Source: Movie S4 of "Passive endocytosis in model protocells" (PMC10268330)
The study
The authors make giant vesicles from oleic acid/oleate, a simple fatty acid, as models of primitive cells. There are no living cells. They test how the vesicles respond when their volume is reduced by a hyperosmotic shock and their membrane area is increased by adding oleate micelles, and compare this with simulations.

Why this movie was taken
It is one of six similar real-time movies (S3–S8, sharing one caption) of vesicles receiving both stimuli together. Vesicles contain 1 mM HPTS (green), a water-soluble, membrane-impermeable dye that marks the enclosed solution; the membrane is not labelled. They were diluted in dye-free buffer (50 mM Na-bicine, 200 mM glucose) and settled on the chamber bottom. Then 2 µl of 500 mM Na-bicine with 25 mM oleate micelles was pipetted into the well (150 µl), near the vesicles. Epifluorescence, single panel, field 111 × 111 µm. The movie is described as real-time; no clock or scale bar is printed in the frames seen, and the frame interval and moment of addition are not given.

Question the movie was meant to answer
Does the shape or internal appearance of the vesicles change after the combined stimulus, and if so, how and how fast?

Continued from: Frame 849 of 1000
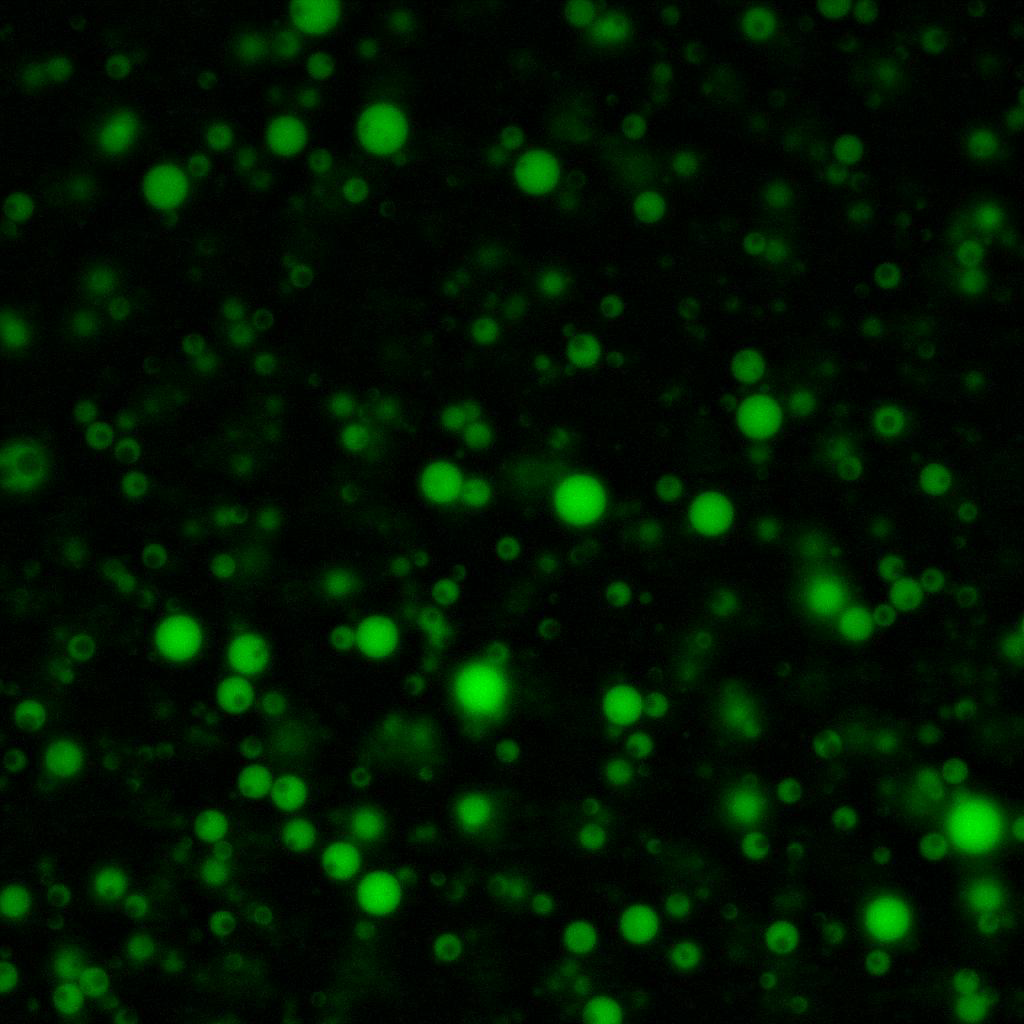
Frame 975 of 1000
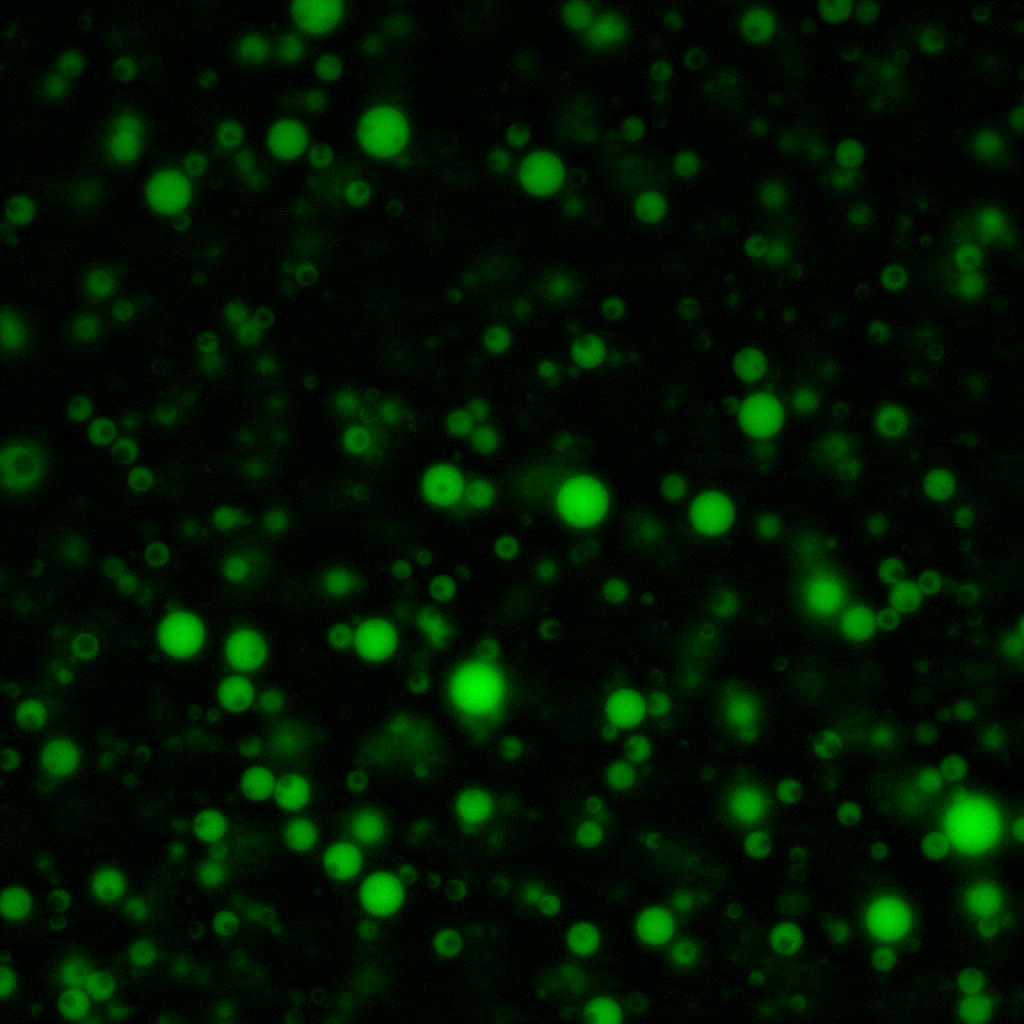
The vesicles end the observed period in the remodelled state, with no large vesicle dividing, bursting or returning to its earlier stretched form. The surplus membrane therefore probably stays accommodated inside, and HPTS stays in the lumens and out of the dark regions.

These regions still move inside round outlines. In the upper vesicle of the touching pair at lower left, the spot leaves the lower rim and becomes fainter near the middle. A large vesicle left of centre, almost evenly filled at frame 849, shows a dim central spot from about frame 913 without any change in outline. It carried a similar small spot between about frames 219 and 597, so an existing pocket has probably come back into focus, and a seemingly uniform lumen doesn't rule out hidden pockets. In the large vesicle near the top, the two main spots move apart, one staying at the rim. Repeated wandering makes sealed inner compartments more plausible, but turning or sliding open cups remain possible.

The elongated vesicle at upper left has lengthened again, with a slight waist, so its shorter oval form was probably a tilted view rather than lasting rounding. It remains undivided.

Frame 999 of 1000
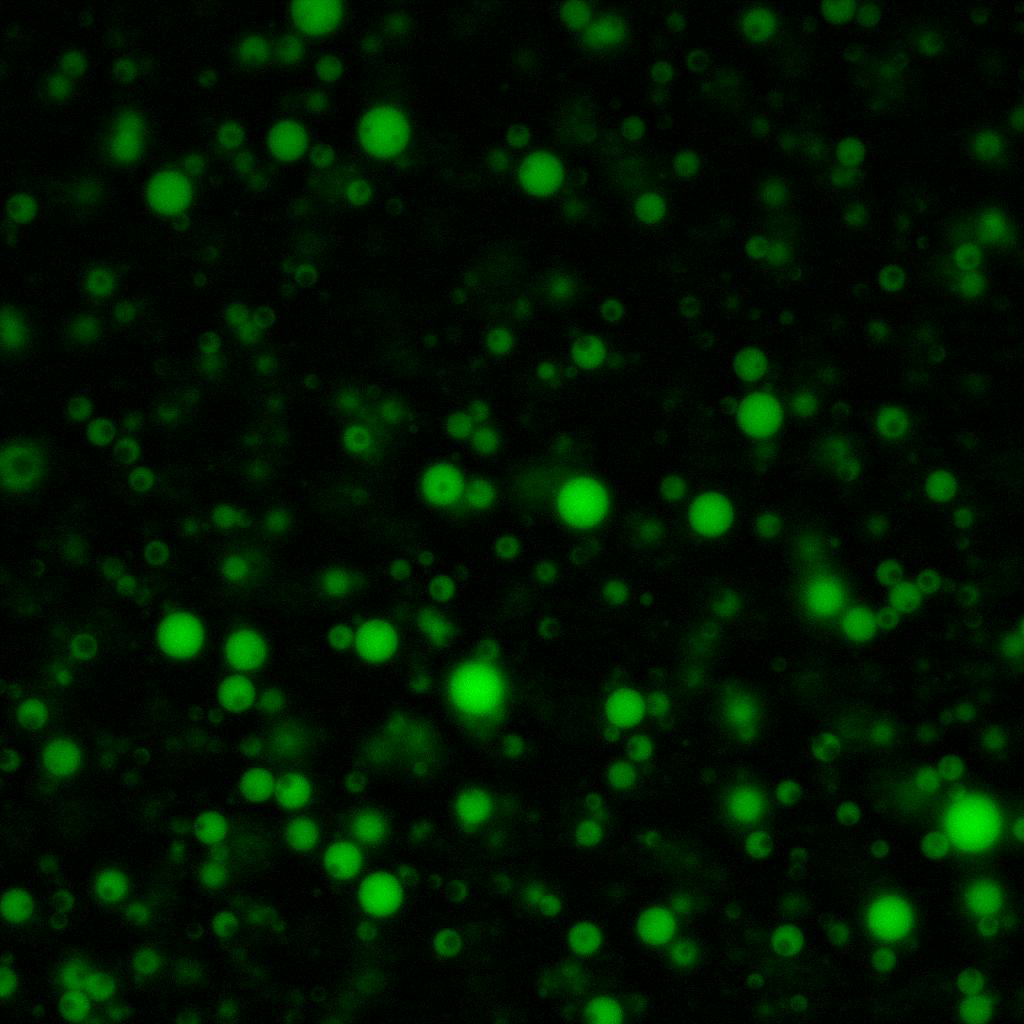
The vesicles did not visibly remodel over this short final interval. Large spheres keep their outlines and bright lumens, dark regions persist in many small and medium-sized vesicles with only slight shifts, and the elongated vesicle at upper left is still two-lobed and undivided. Any remaining water loss or oleate uptake is therefore too slow to change shape on this timescale.

Across the whole movie, the combined stimulus produced a transient elongation and flattening, generally earliest in smaller vesicles, followed by rounding with dye-free interiors in many, sometimes more than one per vesicle. The fast phase was largely over by about frame 345, a third of the way through the recording. The simplest explanation is that flattened vesicles folded inward and enclosed outside solution while HPTS stayed in the lumen. Wandering dark regions make sealed compartments plausible, but without a membrane label or a test of the necks, open cups cannot be excluded here. This movie also cannot separate the contributions of water loss and added membrane.

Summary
These vesicles are closed oleic acid/oleate bilayers whose shape follows the balance of membrane area, enclosed volume and bending elasticity. Water loss and inserted oleate should leave surplus membrane. No clock is printed, so times are frame numbers. At frame 1, large vesicles are round and filled with HPTS, while small ones include tubules and rings. By about frame 60, many tubules have shortened, broadened into sheets or discs and curled into rings with dim centres. Medium-sized spheres stretch, flatten and round up with dark spots between about frames 30 and 170. Vesicles wider than 4 µm follow from about frame 170: they become up to about 45% broader in outline and about 20% dimmer, with little change in total HPTS, so they flatten rather than empty. Most are round by frame 345. From then to frame 999 the vesicles hold this state, with dark regions wandering inside round outlines. Flattened vesicles probably folded inward around dye-free solution while HPTS stayed in the lumen. Some rounding may also reflect returning water, because full mixing dilutes the addition about 75-fold. No large vesicle visibly divides or bursts.

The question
Yes, both shape and internal appearance change. Frames 1, 113, 219 and 345 show tubules disappearing, spheres stretching, flattening and rounding, and dark regions appearing in many small and medium vesicles and some large ones. The large vesicle near the top holds at least two. The order fits the prolate-oblate-stomatocyte-sphere series reported for decanoic acid vesicles after a pH jump (PMC9224789). The movie answers this clearly for shape, but only partly for internal structure and rate. The dark regions exclude HPTS and persist. In a sister movie of the study with a signal in the surrounding solution (Movie S1), similar dark spots are bright in that outside signal, which supports trapped outside solution; a confocal reconstruction (Movie S2) shows dark spheres within dye-filled lumens, so sealed compartments can form. For the vesicles here, sealed compartments and open cups cannot be told apart. The fast phase is largely over by about frame 345, but the frame interval and addition time are unknown, so seconds cannot be assigned. No unstimulated or single-stimulus control is included, so the separate contributions cannot be judged.

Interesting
First, smaller vesicles generally respond before larger ones: among 24 initially round vesicles that deformed, those below 3.5 µm began at a median of about frame 60 and those above 4 µm at about frame 170 (rank correlation 0.62). This could reflect their higher area-to-volume ratio. I am moderately confident, since similar-sized spheres differ and a few of 4.5-5 µm barely deform. Tracking onset against radius under uniform flow exchange would test it.

Second, tubules broaden into flat forms and close into compact rings, whereas micelle feeding in other work can produce long threads. Osmotic loss or rapid flip-flop may favour inward curvature. The change is clear in individual tubules, but its cause is uncertain. Giving each stimulus alone would separate them.

Third, large vesicles that flattened end about 4-8% wider than they began, with only small dark spots. Water may return as the pulse dilutes, while added oleate enlarges the envelope. My confidence is low because focus affects apparent width. Confocal volumes with a membrane dye, plus a sustained osmotic step, would test this. A late-added impermeant second dye would reveal whether pockets are open.

